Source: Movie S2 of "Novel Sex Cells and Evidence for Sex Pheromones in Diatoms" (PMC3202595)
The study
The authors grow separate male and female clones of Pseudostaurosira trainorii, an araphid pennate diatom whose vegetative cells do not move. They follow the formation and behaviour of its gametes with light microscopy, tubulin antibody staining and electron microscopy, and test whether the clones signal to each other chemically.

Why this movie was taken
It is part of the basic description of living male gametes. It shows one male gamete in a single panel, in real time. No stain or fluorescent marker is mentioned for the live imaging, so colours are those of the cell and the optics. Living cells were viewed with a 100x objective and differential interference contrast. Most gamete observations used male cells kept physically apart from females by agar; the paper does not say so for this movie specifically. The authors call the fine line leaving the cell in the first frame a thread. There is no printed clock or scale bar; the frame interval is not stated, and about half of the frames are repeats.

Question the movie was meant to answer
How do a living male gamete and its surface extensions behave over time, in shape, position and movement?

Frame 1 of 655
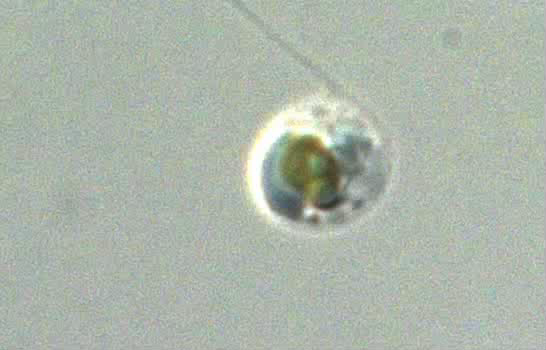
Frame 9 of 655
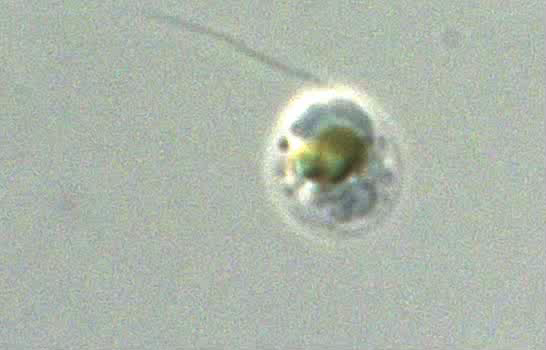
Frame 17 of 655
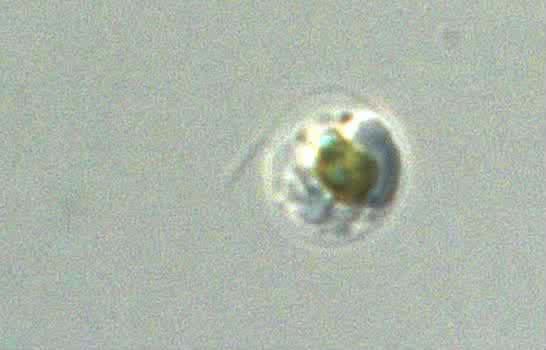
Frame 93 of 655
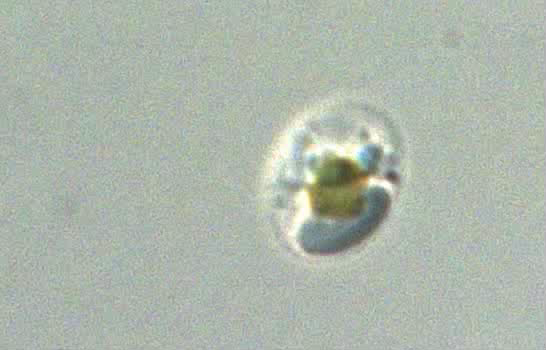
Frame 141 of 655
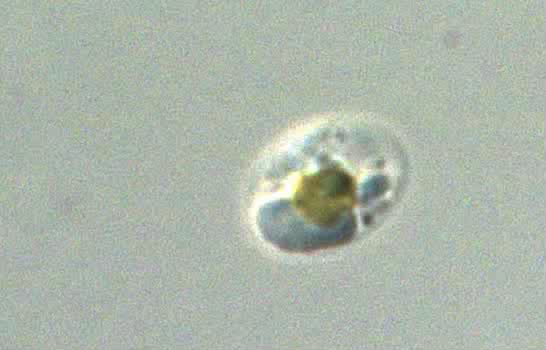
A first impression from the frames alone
The body becomes much smaller in projection and compact, then broadens again. Seen: at the start and end the cell is broad, with a thin clear rim around the organelles. Around frames 345-505 it is nearly round but only about three quarters as wide, with a strong halo, crowded contents and little clear rim. Inference: if it were spherical at both times, it would lose more than half its volume and regain it, and the small bead is far too small to hold the difference. A reversible change from flattened and spread to thick and rounded is more likely. Rolling of a rigid disc cannot give a smaller circle. The notes describe rounding but not this loss and recovery of projected area. Real volume change and focus-dependent edge contrast remain possible.

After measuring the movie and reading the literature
Diatom male gamete shrinks in outline, then re-broadens
In one filmed cycle of one cell, a diatom male gamete lost about half its visible area within about 20 seconds while its sticky thread was out, then broadened again while spinning to reel the thread in, probably by changing between a flattened and a rounded shape, though its thickness was never measured.

In the one male gamete filmed here, once, the body became much smaller in outline and then broad again. Hand-seeded, edge-refined outlines cover about 15,000 square pixels at frames 37-113, 7,300-8,200 around 321-545, and about 14,300 at the end. Equivalent width falls to about 0.73, as the first reader judged. The two tracing methods differ by about 10% on the compact cell, and a cruder mask that includes the halo also shrinks. By the clock in Fig. 3 the shrinkage takes 15-20 s.

The deciding measurement, thickness, was not made, and no stack or focus record exists. What the outlines can say is this. A rigid body is excluded: none can show both a 101 by 99 and a 167 by 116 pixel outline. If each outline is treated as a solid of revolution, implied volume falls only about a sixth from the teardrop at frame 225 to the near-sphere at 345 (526k to 438k cubic pixels). It is more than twice as large at frames 37-113 and again at 655. The simple reading is that the broad cell is shallower than it is wide, about 1.8 um deep against 4 um when round; that depth is inferred. The pale body, clear rim and organelles in one plane agree. Volume loss and regain, or a thin rim hidden by the halo, are less likely but not excluded. Plastid absorbance did not stay constant, which does not help, though it is contaminated.

What sets the shape is untested. The compact cell hardly turns at frames 385-505 and broadens as it spins and reels in. Yet it was also broad at 49-145 with little turning. Among five still series of other gametes, two become broad during reeling (S4, S6), one is mixed (S7) and two stay compact (S5, S8). In Movie S1, the one other movie, area rises only 15-20%, by lengthening alone. The winding cell in SEM Fig. 4 looks globular. I therefore claim the two-fold change for this cell only.

The authors display it in Fig. 3 but comment only on elongation and the blob. They report an equatorial microtubule ring and microtubules wound round the body. Blood platelets are kept flat by such a rim until they round up. A reeled-in thread doing the same is possible but weakly supported; spreading on the glass fits as well. I found no printed report of this cycle in diatom gametes in a limited open search. Disc-to-sphere change itself is well known.

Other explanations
1. Real volume loss and recovery (about 18%). For: outlines alone allow it, and the tip empties much of a large grey vacuole-like body towards a blob. Against: a spherical reading needs about 60% of volume to leave and return, about 40% between frames 169 and 205 (3.8 s); the blob, about 20-24 px wide, holds about 5,000 px3, about 1% of the apparent loss (estimate). Not excluded.
2. Rigid rotation of a flattened body (under 2%). A rigid ellipsoid cannot show both 101 x 99 and 167 x 116 px outlines: the first needs a middle axis of at most about 101, the second at least 116. The teardrop is also a deformation.
3. Focus or halo hiding the rim as main cause (about 10%). For: the halo strengthens and could mask a thin skirt; no focus record. Against: contents also crowd together, internal edges and blob stay sharp, and the threshold mask, which includes the halo, also shrinks (about 20,000-21,000 to 13,400-14,000 px2 in frames without the blob attached). A partly hidden skirt remains possible.
4. Coverslip pressure alone (about 5%): could give a flat start, not spontaneous rounding and re-flattening.
Driver, if the shape reading holds (all untested): wound microtubule ring about 20%; amoeboid or adhesive spreading on glass about 45%, favoured by clear veil-like margins at 541-561, though the spread cell can still spin; otherwise unknown.

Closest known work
Nearest: PMC3202595 (source, opened): same cell and frames shown; elongation, winding and ring reported. Left as new: the measured two-fold area loss and recovery in 1 cell and the near-constant implied volume from teardrop to sphere. Nearest for the kind of change: PMC5860797 (opened, passages): platelets go from disc to sphere within seconds as a marginal microtubule band coils, modelled at set volume; there the change is activation and no thread is paid out and rewound. PMC4081721 (opened, passages): Tabularia male gamete tracks and a small mean diameter difference between treatments; no such cycle in the passages read. PMC5558960 (opened, passages): early araphid gametes; none found. PMC5676960 (opened, passages): Ardissonea male contents contract and become spherical once, during formation; not shown reversing or tied to a thread. PMC6678703 and PMC11285727 (platelet reviews): search results only.

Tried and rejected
Threshold mask: takes in halo and blob, misses pale rim; kept only as a halo-inclusive control. Polar edge tracing: failed at frames 185-230 and on some pale early frames; replaced there by hand-seeded outlines. Plastid absorbance as a thickness gauge: fell from about 560 to about 180, then about 350; a pure change of shape should roughly keep it, so it does not support the reading, but the plastid turns edge-on and halo light contaminates it, so it does not decide. Rotation tracking: unreliable at frames 625-649 (correlation 0.41) and during the fast first spin. Rules 'more thread out means smaller' and 'spinning means broad': neither holds across S1, S6, S7 and frames 49-145.

